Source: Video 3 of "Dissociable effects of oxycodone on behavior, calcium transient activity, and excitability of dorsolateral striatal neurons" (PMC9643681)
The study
The authors use head-mounted miniature microscopes (Miniscopes) to record calcium activity of neurons in the dorsolateral striatum or cerebral cortex of freely moving mice, before and after a systemic injection of the opioid oxycodone or saline.

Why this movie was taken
It is the pre-injection (no drug yet) recording from an A2A-Cre mouse. A Cre-dependent AAV carrying the calcium sensor GCaMP6f (brighter when calcium rises) was injected into the dorsal striatum, so that it is expressed mainly in medium-sized spiny neurons of the indirect pathway; both cell bodies and neuropil can fluoresce. Imaging is through an implanted 1.8 mm GRIN lens while the mouse moves in a 30 cm wide cylindrical chamber. Single greyscale panel, raw: no motion correction or background subtraction. Acquired at 20 Hz in sessions of about 5 min; the length of this clip and its playback speed are not stated. No scale bar or clock.

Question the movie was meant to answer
What calcium activity, if any, can be seen in these striatal neurons before drug, where in the field, and how does it vary over time?

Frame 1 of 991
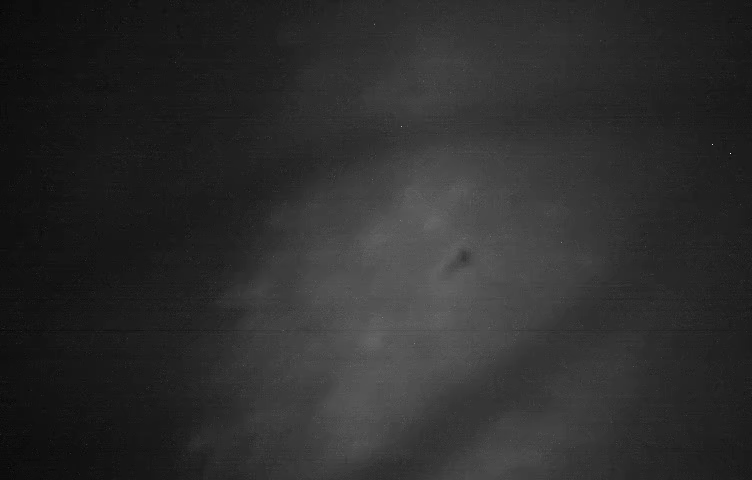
The tissue is dorsal striatum in a freely moving mouse, where A2A-Cre restricts GCaMP6f mainly to indirect-pathway spiny neurons. These GABAergic cells project to the external globus pallidus and, in the classical view, help suppress competing actions, though other recordings find them active alongside direct-pathway cells at movement onset. Their strong resting potassium conductance keeps them silent until convergent cortical and thalamic glutamate depolarises them. Calcium then enters through NMDA receptors and voltage-gated channels, so GCaMP6f brightens within tens to hundreds of milliseconds and fades more slowly. Dopamine D2 receptors restrain this excitability, and adenosine A2A receptors promote it. This pre-drug recording shows how these neurons behave before oxycodone, which can change striatal activity through opioid receptors and dopamine release.

At present the population looks quiet or only weakly active: a dim, diffuse glow, probably neuropil plus out-of-focus cells, fills the central tissue, with only a few soft, slightly brighter patches that could be somata at resting calcium. Broad dark bands crossing the glow are probably blood vessels absorbing light, although unlabelled axon bundles could look similar. One frame cannot separate resting fluorescence from activity; a patch must rise and decay independently of its surroundings to count as a transient.

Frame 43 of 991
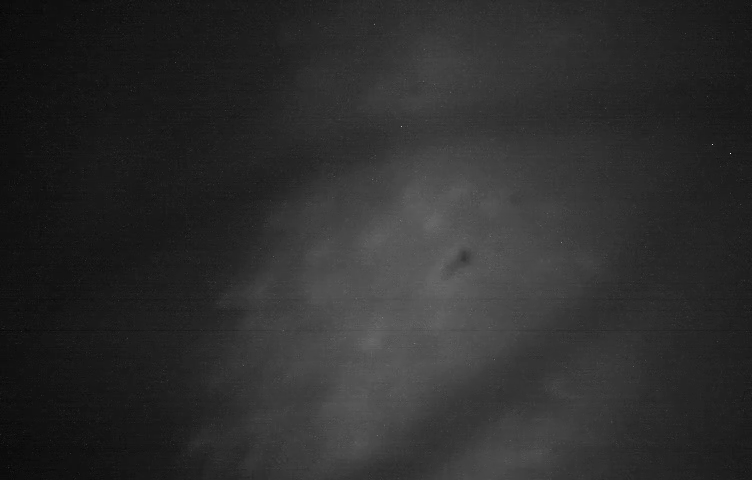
Scattered indirect-pathway neurons, or small knots of their dendrites, briefly raise their calcium, mostly weakly, and one of these rises is shared. Next to the dark spot, its lower-left flank brightens by about frame 9 and softens slowly, and beside the bright patch above the spot GCaMP6f strengthens around frames 15 to 17 and is lower again by 36.

The clearest event comes at about frames 23 to 29. Two patches across the lower dark band and one at the lower left edge lift together, while the diffuse glow of the central tissue climbs by about 4 percent and then falls back. The dim margins of the field do not follow, so this is more likely neuropil calcium than a change in illumination. Probably, a weak common burst of cortical or thalamic input reached many spiny neurons and brought only a few of them to fire.

The patches across the lower band are still faintly visible now, and new soft patches appear at the upper right and left of the central tissue, too recent to call transients. The lower patch, well below and to the left of the dark spot, barely changes, so it is more likely resting fluorescence. The tissue texture stays in place, which argues against sideways motion, although slight focus changes could still mimic the weakest signals.

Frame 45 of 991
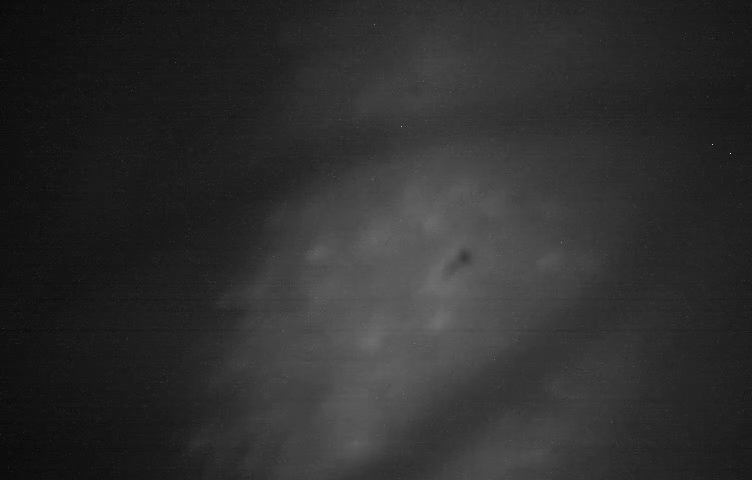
Several indirect-pathway neurons probably raise their calcium almost together. GCaMP6f brightens in separate soma-sized patches: one toward the left of the central tissue, one just below the small dark spot, and one across from it near the right margin. All persist now. The diffuse glow of the central tissue rises by about 5 percent over the same two frames while the dark margins of the field stay level, so neuropil around these cells is probably loading with calcium too.

This near-simultaneous onset suggests a shared drive. A common burst of cortical or thalamic input, perhaps tied to movement, could depolarise scattered spiny neurons and their overlapping dendrites together while many somata stay near rest.

A fast GCaMP6f rise could fit in so short a step, but a small focus shift could also sharpen several cells at once. The tissue texture does not move sideways, which leaves axial motion as the main alternative. A gradual decay, at different rates in each cell, would favour real transients.

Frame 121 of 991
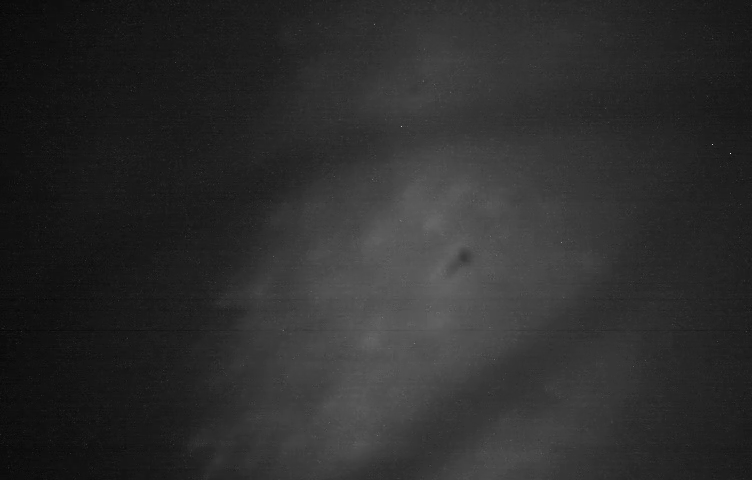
Indirect-pathway activity here passes through several small groups. The spiny neuron just below the dark spot completes a calcium transient first. Its GCaMP6f keeps rising to a peak near frames 53 to 57, fades through frames 70 and 83, and is almost back to the surrounding level by frame 108. A source between it and the dark spot rises and falls with it, perhaps a neighbouring cell or dendrites sharing its input.

The left and right-margin cells have already dimmed by frame 57, while this one is near its peak. These different time courses favour real activity over the focus shift I considered, and suggest that any shared input at frame 45 was followed by cell-specific firing. If the clip keeps every 20 Hz frame, the fall takes about two seconds, longer than a single-spike GCaMP6f response and more consistent with a burst that tapers off.

Other cells take their turn. A source on the upper rim of the dark spot flares near frame 73, a left-edge cell near 85, and then a second group rises together between about 99 and 105: the lower-left flank of the spot, a cell just right of the upper cluster, and a long, thin process running in from the lower left edge. The rim and flank fire at different times, so they are probably two separate sources. By 121 this group has largely faded as calcium is pumped out, and the lower patch has stayed steady throughout, consistent with resting fluorescence.

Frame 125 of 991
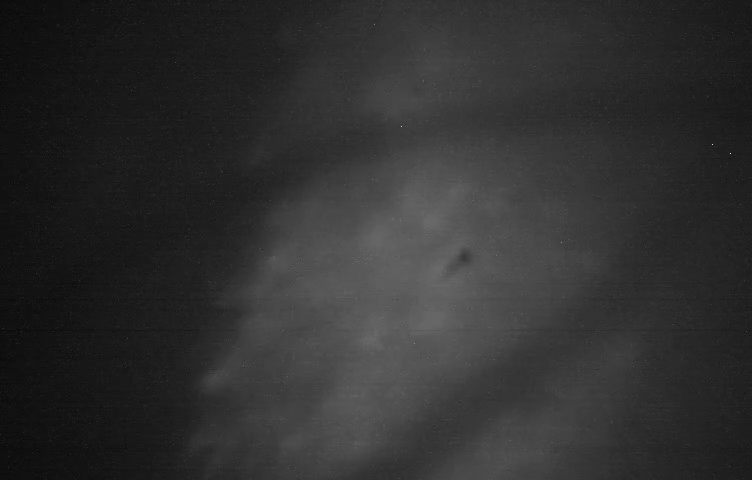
Indirect-pathway tissue across the left and central parts of the field brightens together, probably as a broad rise in neuropil calcium with a few cells joining in. GCaMP6f signal begins to lift along the left edge by frame 123. By frame 124 a compact patch stands out at its lower end, with a fainter one beyond the lower dark band, and both persist now. The tissue above the upper band also brightens. If every 20 Hz frame is kept, this takes about 0.2 s, fast enough for shared cortical or thalamic input to dendrites across many spiny neurons, perhaps during a movement.

A small part of the step is not neural, because the darkest corners of the field rise by about one grey level at frame 123. The central tissue gains about five times as much, in a pattern that follows the left-central tissue and the compact patches, so most of the rise there is probably calcium.

A head movement that refocuses the tissue remains an alternative: the upper band's edge sharpens while patches above the dark spot soften. Central patches barely move, which argues against a large sideways shift. Slow, separate decays would favour calcium; a joint, abrupt reversal would favour motion.

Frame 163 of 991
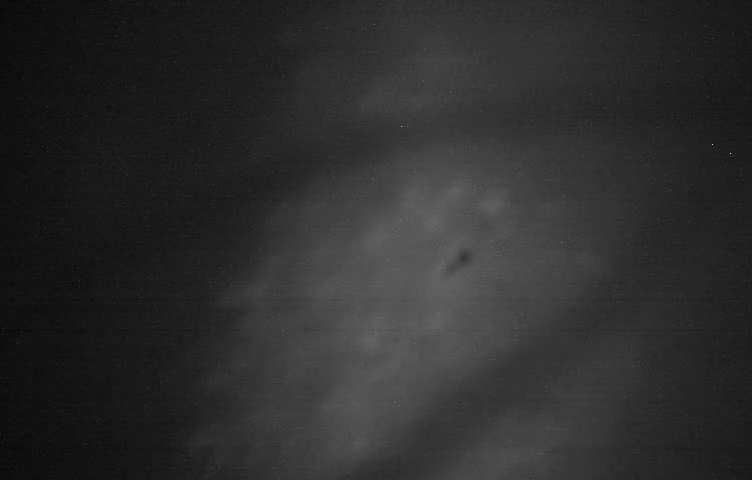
Activity in the indirect pathway passes from the left edge to a different small group of spiny neurons. The compact left-edge patch begins to fade after frame 129, has lost half its GCaMP6f signal by about 135 to 139, and leaves only a trace by 151. If every 20 Hz frame is kept, that half-fall takes about 0.4 s and the tail about a second, a gradual decay that fits calcium clearance better than an abrupt reversal of motion.

By frame 144 a cluster above the dark spot brightens, including a soma-sized cell just to its right, along with a patch beyond the upper band. That near-right cell fired weakly at about frame 105, so it is being recruited again; it peaks near 153 and is still bright now. Another cell, beside the persistent lower patch, stands out at frame 150, dims by frame 157 and is nearly gone now. Its steady neighbour makes refocusing an unlikely cause of that brief signal.

Probably, changing cortical and thalamic inputs recruit different spiny neurons in turn, perhaps as the mouse's movement changes, with neighbours sharing some input but firing for different lengths of time.

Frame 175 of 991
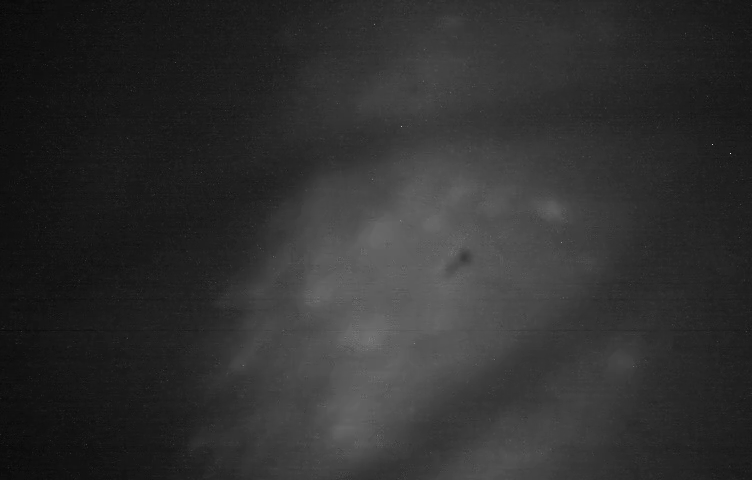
A wider set of indirect-pathway neurons is now raising calcium in sequence, ending the quieter spell. GCaMP6f first brightens in a soma-sized cell well to the right of the cluster above the dark spot, farther out than the near-right cell active a moment ago; it is faint at frame 169 and strong by 173. A patch in the left-central tissue follows from about frame 171, along with diffuse glow that climbs by about 8 percent across the left and centre, probably neuropil. By frame 175, the tissue just left of the persistent lower patch and the tissue below it are brighter, and a new patch appears beyond the lower band.

If every 20 Hz frame is kept, these onsets span about 0.3 s. Probably, a building volley of cortical and thalamic input brings cells to threshold at different moments, perhaps as movement changes. This stagger fits one abrupt refocusing poorly, but the softening cluster could reflect either calcium decay or gradual axial drift.

The compact core of the lower patch does not itself rise; the new signal lies beside it. The broader patch is therefore better explained by an active neighbour, or its dendrites, next to a steadier soma than by a burst in the soma already visible.

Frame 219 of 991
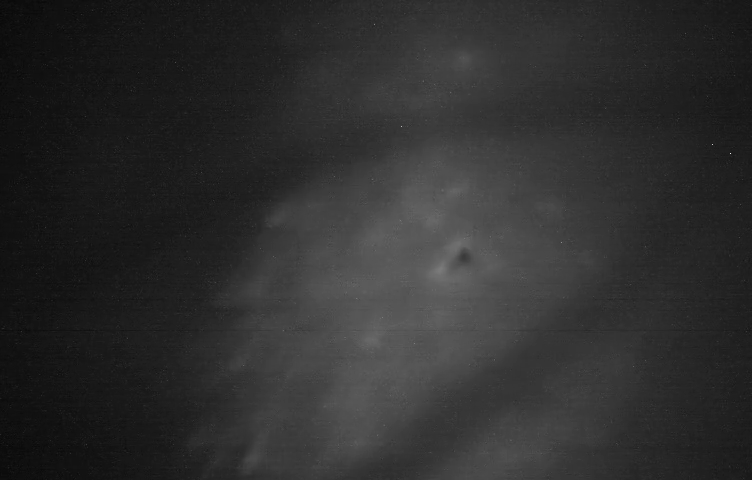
The volley first spreads and then breaks up into a relay, with small groups of indirect-pathway neurons taking turns as the earlier ones recover. The diffuse glow peaks near frame 187, about 11 percent above its level before the volley, then falls, probably as shared neuropil calcium clears. The neighbour of the lower patch peaks near 183 and fades, with a smaller rise in the patch's own core near 187. A source beside the lower band flashes near 185, while the far-right cell and the patch beyond the lower band fade gradually. A compact cell in the cluster above the dark spot flares by frame 190. By 197 a streak of tissue beside it and a left-edge cell are bright, and both weaken by 204.

By frame 212 GCaMP6f brightens on both sides of the dark spot and remains visible now, with a patch just right of the spot and a bright source at the lower left edge. The spot's two sides probably belong to separate cells or dendrites rather than one cell hidden behind it, since the upper rim and lower-left flank fired apart near frames 73 and 103. Patches also appear at the upper left edge and beyond the upper band.

These separate time courses, over about 2.2 s if every 20 Hz frame is kept, favour changing excitatory input over one focus shift.

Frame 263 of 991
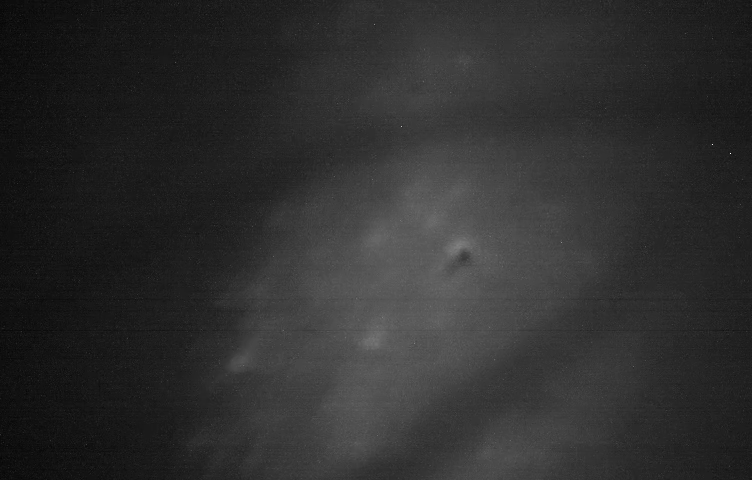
The indirect-pathway population keeps its activity sparse by passing it between small groups, and several cells are recruited again. A patch beyond the upper band peaks near frame 227 and fades slowly. A cell left of the cluster above the dark spot and another beyond the lower band brighten by frame 226 and peak near 230 to 234, with a streak of lit tissue joining the first to the cluster. The core of the lower patch then flares, rising from about frame 243 to a peak near 249 and decaying over the following second. It rises without the neighbour that was active near 183, so two sources lie side by side here. This rapid rise and slow fall fits a brief burst of spikes, followed by calcium clearance and GCaMP6f unbinding.

The left-edge cell rises again at frame 248, softens, then is brighter now, probably starting a second burst.

The two sides of the dark spot behave differently: the lower-left flank fades by about 234, while the upper rim brightens from 248, peaks near 259 and persists. The dark core itself stays in place, so two neighbouring cells or dendrites are more likely than tissue sliding behind it.

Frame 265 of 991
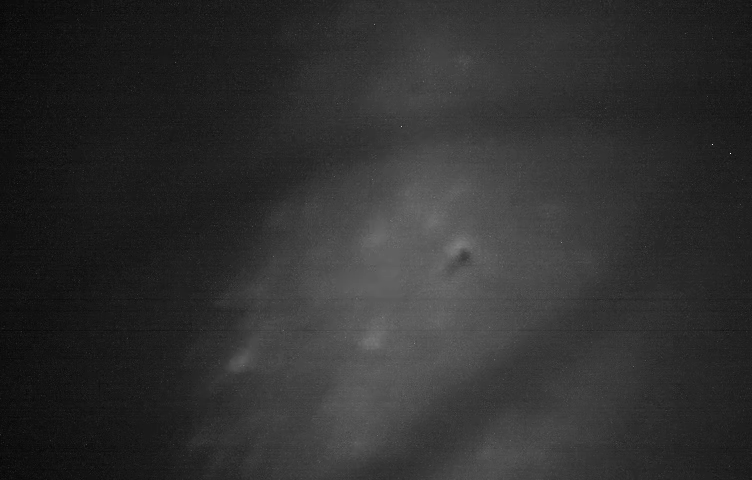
Indirect-pathway tissue left of the dark spot starts a shared calcium rise. Between frames 263 and 265, about 0.1 s if every 20 Hz frame is kept, the diffuse GCaMP6f glow climbs by about 3 percent at the centre of the field, most strongly in a column running from the upper cluster through the cell left of it toward the lower patch, and that cell's own signal becomes less distinct from its surroundings. The dark margins of the field barely change over these frames, so this is not simply brighter illumination. Such spread without a new soma-sized patch would fit subthreshold or weakly spiking input to overlapping dendrites, or active cells below the focal plane. Only two frames are compared, so a decay over later frames is needed to confirm it.

The left-edge cell is still gaining GCaMP6f signal, in line with a second burst under way. The lower patch and the upper rim of the dark spot barely change, as expected when GCaMP6f decay is slow relative to this interval. The tissue and vessel-like bands hold their position, giving no sign of a sideways shift.

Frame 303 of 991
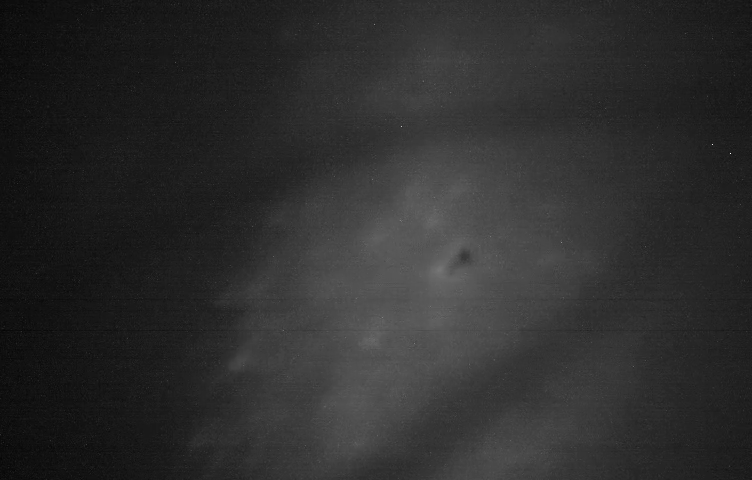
The shared rise fades, and the indirect-pathway population then recruits another set around the dark spot. The diffuse glow holds through frame 267 and is back near its earlier level by 279, about 0.6 s if every 20 Hz frame is kept, a decay that supports a brief, real rise in neuropil calcium. GCaMP6f at the spot's upper rim, in the lower patch and in the cell left of the cluster fades over the same second. The left-edge cell peaks near 269 and loses about half its signal by 283, but it does not return to rest: it lifts again slightly near 295 and is still visible now, as if a few more spikes topped up its calcium.

By frame 290, a faint patch below the dark spot and another near the right margin brighten. The first fades by 297, just as the spot's lower-left flank peaks; the flank is already softer now, while the right-margin cell persists. That cell and the flank fired before, near frames 45 and 213, so both belong to a recurring pool. Probably, partly shared cortical and thalamic input drives these cells, with differing burst timing and duration.

The flank was last active about 4 s ago. Its activity without the upper rim again supports two separate sources.

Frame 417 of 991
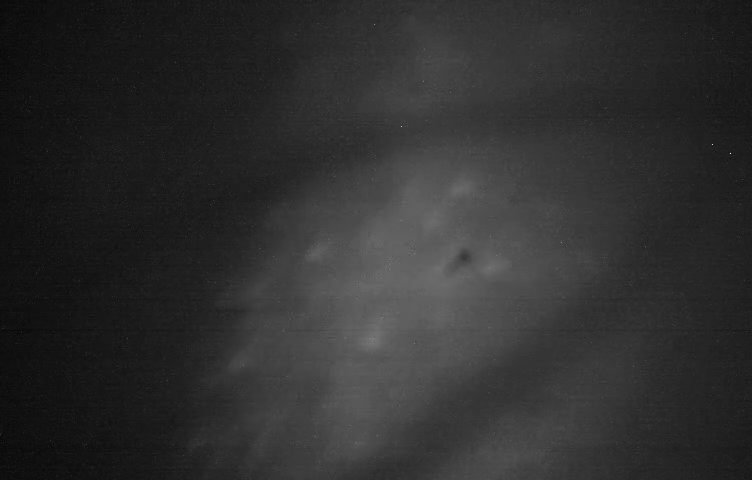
Indirect-pathway neurons fire in three bouts, each with its own mix of cells. The dark spot's lower-left flank is near background by about frame 325. Between 321 and 333, GCaMP6f flares in the lower patch, then the cell below the spot, the left-edge cell and the spot's upper rim. The rim falls fastest, the cell below the spot and the left-edge cell are much weaker by 360, and the lower patch decays more slowly.

A second bout builds from about 371 at the left edge, where a cell that fired near 125 is active again, together with a return of the upper rim. A left-margin patch and a cell beside the upper cluster join by 387, and a strong soma-sized cell at the top of the cluster peaks near 391. As that cell fades, a third group rises within a few frames of 415: the left-central cell first seen at 45, a patch just right of the spot and the lower patch, above a diffuse glow that climbs by about 8 percent.

From the first bout to the third takes about 4 s if every 20 Hz frame is kept. Probably, excitatory input arrives in episodes, perhaps with changes in movement, and each episode favours a different ensemble drawn partly from a recurring pool. The tissue stays in place to within about a pixel, so sideways motion is unlikely.

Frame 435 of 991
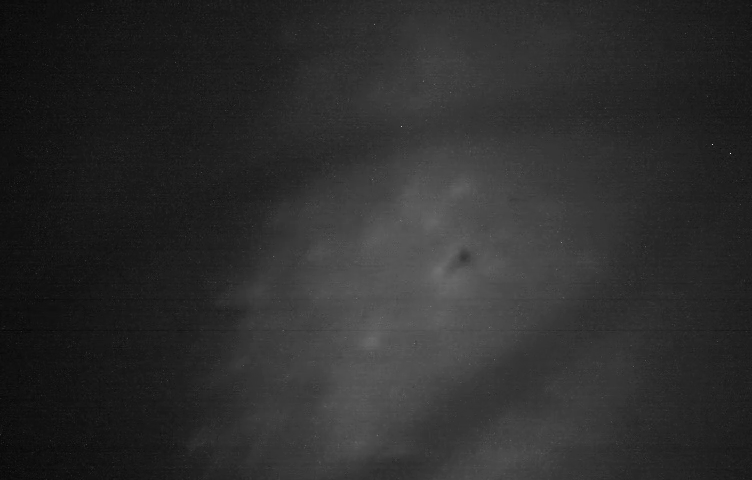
The third bout winds down in most of its indirect-pathway cells, while two sources join late. GCaMP6f at the dark spot's lower-left flank begins to lift by about frame 417, peaks near 427 with a soft halo below the spot, and is fading now. A fainter patch at the lower end of the central tissue, near the lower band, brightens near 429. Meanwhile the left-central cell, the patch right of the spot and the left-edge cell dim, and the lower patch shrinks to its compact, steadier core. The diffuse glow also eases, probably as shared neuropil calcium falls.

If every 20 Hz frame is kept, the flank takes about 0.5 s to peak, slower than a single-spike GCaMP6f response and more like several spikes adding up. It last peaked about 6.5 s ago, so it belongs to the recurring pool, recruited by a later part of the same excitatory episode. The spot's upper rim stays at rest throughout and the dark core does not move, so the flank is probably an independent source, and the distant cells fading in place favour real calcium decay there.

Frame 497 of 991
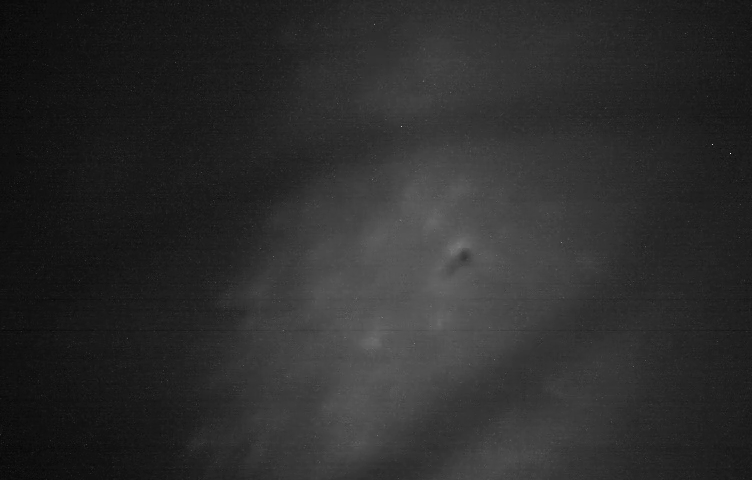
Another small ensemble of indirect-pathway neurons takes its turn, most strongly the recurring cell just below the dark spot. A cell at the left of the upper cluster flares first, near frame 447, and is back near background by 457. The lower patch's core follows, peaking near 453. Then the cell below the spot brightens from almost nothing, joined by the upper rim of the spot, a patch beyond the lower band and another beyond the upper band. This cell fired near frames 53 and 331, so it belongs to the recurring pool. If every 20 Hz frame is kept, its GCaMP6f peaks about 0.4 s after onset and falls over about 2 s to a faint trace now, consistent with a burst of spikes followed by calcium clearance. Probably, partly shared excitatory input reached these cells, and each fired for a different time.

The source between that cell and the dark spot brightens again near frame 478 and fades within half a second or so, while the upper rim climbs further from about 485 and persists. The dark core stays in place and the rim often fires without the flank, so neighbouring sources with their own timing explain this better than tissue moving behind the spot.

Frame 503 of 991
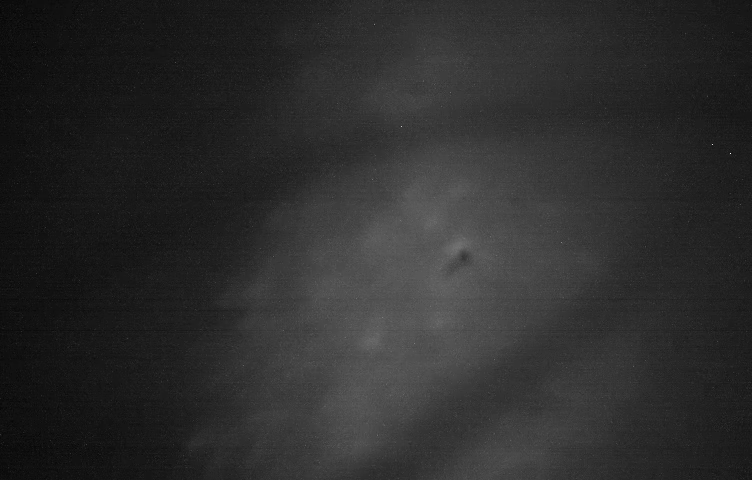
The indirect-pathway population enters a lull, with no new cell recruited over these six frames, about 0.3 s if every 20 Hz frame is kept. The cell below the dark spot keeps fading, in line with calcium clearing after the last ensemble. The exception is the source on the spot's upper rim, whose GCaMP6f rises slightly again, by roughly a fifth, before levelling off. A few further spikes there would be enough, while the flank beside it stays at rest.

A faint brightening of the whole field at frame 499 also reaches the darkest corners, so it is not neuropil calcium. The lower patch holds its compact core and the left-edge tissue keeps a faint, steady glow without a transient. Probably, excitatory input is now too weak or scattered to bring many spiny neurons to threshold, and their potassium conductance returns them to rest.

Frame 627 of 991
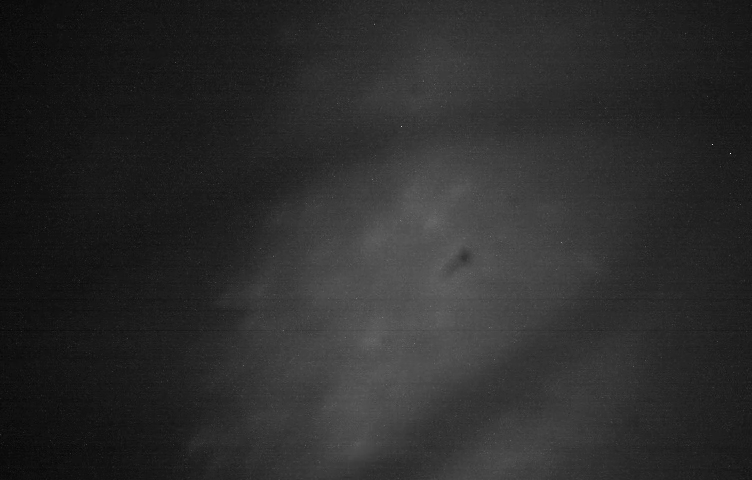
The indirect-pathway population stays mostly silent for about 6 s, if every 20 Hz frame is kept, broken by one strong, isolated burst. A source at the lower end of the central tissue, beside the lower dark band, is at background until frame 559 and peaks by 565, about 0.3 s later, with a streak running up from it that could be dendrites or nearby neuropil. Its GCaMP6f has lost about half its strength within half a second or so, is much weaker by 589 and is nearly gone now, as expected when calcium is cleared after several spikes. A weaker signal rose at about this place near frame 49, so it may be recruited only rarely. The rest of the field barely changes, so refocusing is an unlikely cause, and this neuron probably received strong input that its neighbours did not share.

The dark spot's upper rim fades to near rest by about 533 without the flank brightening, as expected for calcium decay in a separate source. The lower patch and a compact cell above the spot stay faintly visible, consistent with resting fluorescence. Probably, shared excitatory drive is low, perhaps because the mouse's behaviour has changed.

